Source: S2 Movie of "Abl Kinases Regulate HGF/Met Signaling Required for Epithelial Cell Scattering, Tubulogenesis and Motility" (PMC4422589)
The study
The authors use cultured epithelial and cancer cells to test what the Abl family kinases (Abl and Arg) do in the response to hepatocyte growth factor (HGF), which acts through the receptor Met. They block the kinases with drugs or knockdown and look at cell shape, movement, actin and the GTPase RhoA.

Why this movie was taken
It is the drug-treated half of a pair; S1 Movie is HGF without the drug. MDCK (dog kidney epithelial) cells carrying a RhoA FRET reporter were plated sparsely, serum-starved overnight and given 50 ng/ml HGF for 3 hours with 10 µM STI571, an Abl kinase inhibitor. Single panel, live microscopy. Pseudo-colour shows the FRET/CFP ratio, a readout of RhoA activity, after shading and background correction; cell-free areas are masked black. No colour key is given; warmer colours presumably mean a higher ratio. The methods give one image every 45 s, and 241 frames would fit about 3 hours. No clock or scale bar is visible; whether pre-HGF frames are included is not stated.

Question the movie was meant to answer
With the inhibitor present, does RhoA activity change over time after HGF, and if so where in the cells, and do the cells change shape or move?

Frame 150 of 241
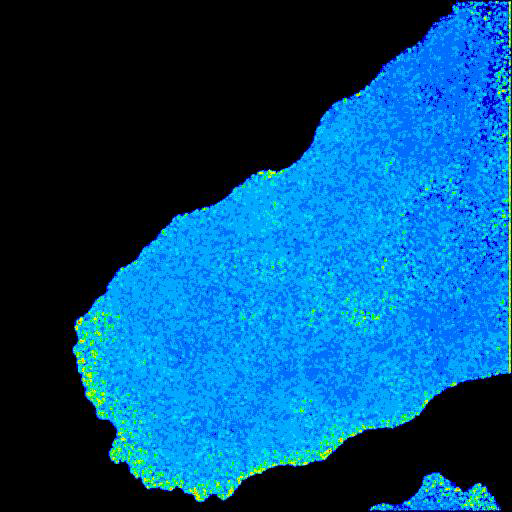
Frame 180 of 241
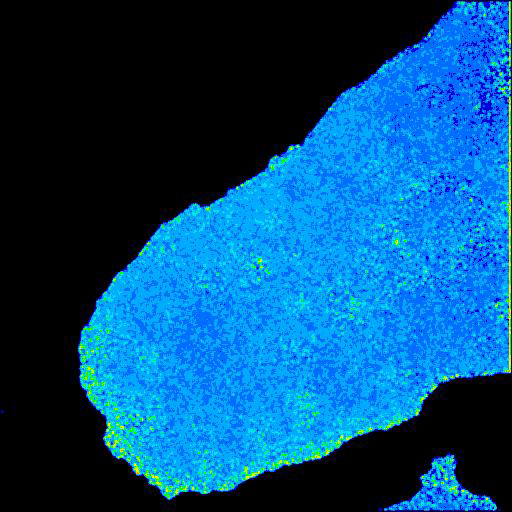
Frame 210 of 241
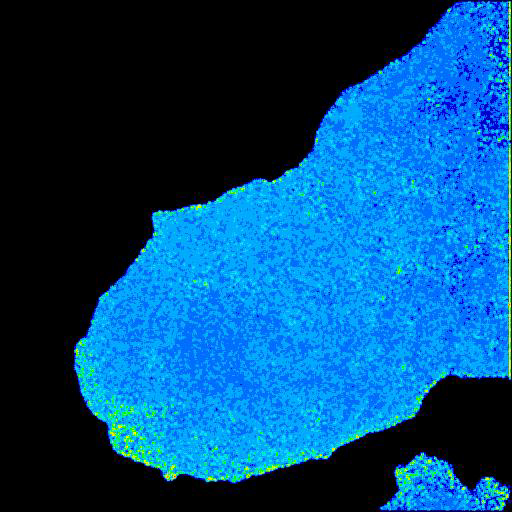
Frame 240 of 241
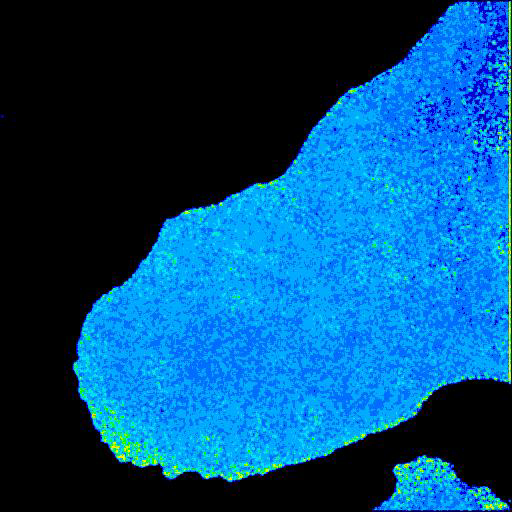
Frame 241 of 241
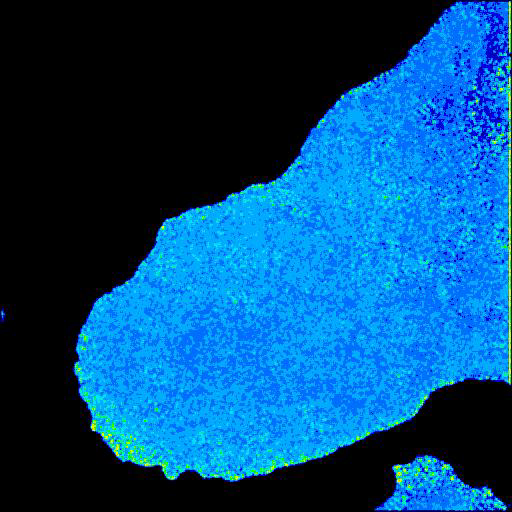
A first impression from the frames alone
Raised RhoA zone shrinks from a two-sector rim to one broad focus at the lower corner. Seen: until about frame 150, similar narrow bands line the front and the lower corner. From about frame 165 to 234 the front band thins and fades, while the corner zone spreads inward to roughly twice the earlier band width by eye and is densest around frames 210-227. The corner is retracting for part of this time. Inference: two edge sectors may compete for a limited activator (for example a RhoA GEF or Met signalling), so the cells settle on one focus. Alternatively, two neighbouring cells change independently. The inward broadening is harder to explain by thin-edge noise than a narrow rim is, though a flat, thin lamella at the corner could still mimic it. The notes report the fade and the persistence separately, not as one redistribution.

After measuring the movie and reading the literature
Edge RhoA signal fades in front, broadens nearby
In one drug-treated cell island, seen once, the RhoA-sensor signal along the front edge slowly fades while a neighbouring corner grows a wider bright patch, and the movie gives no good evidence that the two places compete, though it cannot rule that out.

The first reader's description holds for one event in one island. In this HGF plus STI571 field the raised-ratio band along the blunt front fades and closes from its upper end toward the cleft, while the zone at the lower corner widens inward. Measured 4-24 px from the edge, the front falls from about 2.18 to 1.91 and the corner rises from 2.11 to about 2.33 (approximate scale from Fig 5A). Corner width roughly doubles, from 15-18 to 30-33 px. Three details change the story. The corner is already growing at frames 121-150, before most of the front loss. The bottom rim fades as well. And the corner is densest during re-protrusion after a retraction (edge radius 152, 145, then 153 px). None of the other three movies shows the same pairing, but none is a second STI571 field.

Competition between the two sectors is not supported, and not excluded. Total hot rim area drops from 7702 to 4861 px, so nothing is simply handed over. The sectors oppose each other only as slow trends (raw r = -0.58), and such drifts also link distant sectors. After detrending, zero-lag correlation is between 0.17 and -0.06, with about -0.2 at lags of 10-20 frames. An injected exchange showed that the test catches fast exchange of 0.04-0.06 ratio units but misses slow exchange, the kind proposed.

I favour separate, local turnover of lamellae, at about 0.55. The corner goes through its own retract-and-protrude cycle while the front edge hardly moves, and the paper's 3 h YFP composite shows a dimmer, broader corner and brighter cytoplasm near the front edge (by eye). One supporting measure had to be withdrawn. Frame-to-frame noise followed the warm zone, but rim and interior are equally noisy at the same ratio, so it does not reveal thickness. Thickness, cell boundaries and cause therefore remain untested. The ratio itself could be real RhoA activity, as in fibroblast edges, or a known thin-region bias; a dim patch with a low ratio of 1.33 argues that dimness alone is not enough.

The source paper prints the end state in Fig 5A but discusses only suppression of the average rise (Fig 5B); S4 Fig shows the GNF2 pair. The nearest opened paper, PMC4766498, already reports broad edge RhoA zones through protrusion and retraction. What is left is one uncontrolled example in a new setting, of low interest until raw channels and more fields are examined.

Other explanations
1. Competition for a limited activator (GEF/Met), 0.1: not supported, not excluded. For: opposite slow trends (raw rim r = -0.58, frames 150-241); detrended r of about -0.22 and -0.18 at +10 and +20 frame lag. Against: zero-lag detrended r is 0.17 to 0.07 for smoothing 8-20 and -0.06 at 30 (hot-area version 0.29-0.30); hot rim area is not conserved; slow opposite drifts below -0.5 occur in 8 of 66 S2 sector pairs, several far apart. Power: injected exchange of 0.04-0.06 ratio units would pass r < -0.2 in 67-94% of trials if fast (tau 6 frames), but only 11-33% if slow (tau 15); at 0.02 or less it is missed. Slow competition, the kind proposed, is thus essentially untested. The 0-pairs-below -0.2 result in four movies (66, 66, 15, 36 pairs) has the same limit, and S3/S4 share common-mode jumps.
2. Thin-region ratio artefact as the main source of the height of the signal, 0.3 (overlaps the best explanation). For: Fig 5A YFP composite, warm areas largely YFP-dim in the S1 panel, documented artefact. Against: the dim low-ratio patch; a zone tens of px wide; in S4 Fig, dim cells are often cool (by eye); the noise proxy gives no support.
3. True RhoA intensification in one corner cell during retraction then re-protrusion, 0.2. For: 2.11 -> 2.33, peak with re-protrusion. Against: weak velocity correlation; no dead sensor.
4. Focus, bleaching or display scaling, <0.05: interior nearly flat, sectors move oppositely.

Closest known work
Nearest, opened: PMC4766498, fibroblast RhoA sensor with a broad gradient several micrometres from the edge at steady state, on during retraction and in Y-27632 protrusion. Same: broad edge zone tied to edge cycles. Differs: single fibroblasts, no HGF or Abl inhibitor, no neighbouring zones. Left as new: only that one such zone widened next to a fading one in an HGF+STI571 MDCK island, once.
PMC3818223 (opened): RhoA in a 0-1 micron band at extending MEF edges; narrower, single cells.
PMC2603592 (opened): migratory HeLa cells have RhoA polarised opposite to migration after EGF; differs in cell type and single-cell scale.
PMC8418531 (opened): false edge gradients in ratio images of thin, dim regions; a method paper.
PMC4422589, source. My searches found no match for competing edge sectors in MDCK islands; the search covers titles and abstracts of open papers only.

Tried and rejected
Noise as a sign of thin lamella: front 0.181 -> 0.131, corner 0.167 -> 0.180, interior 0.094-0.124 looked supportive, but the matched-ratio control removed it (in S1 too, rim and interior differ by under 0.01). Zero-lag anticorrelation: only raw, not detrended, with low power for slow exchange. Conserved total: rejected. Edge speed as driver: weak. Sector test in S1, S3, S4: no detrended opposition, one slow pair below -0.5 in S4 (-0.74). YFP pixel values from Fig 5A: figure file not in the sandbox, so by eye only.

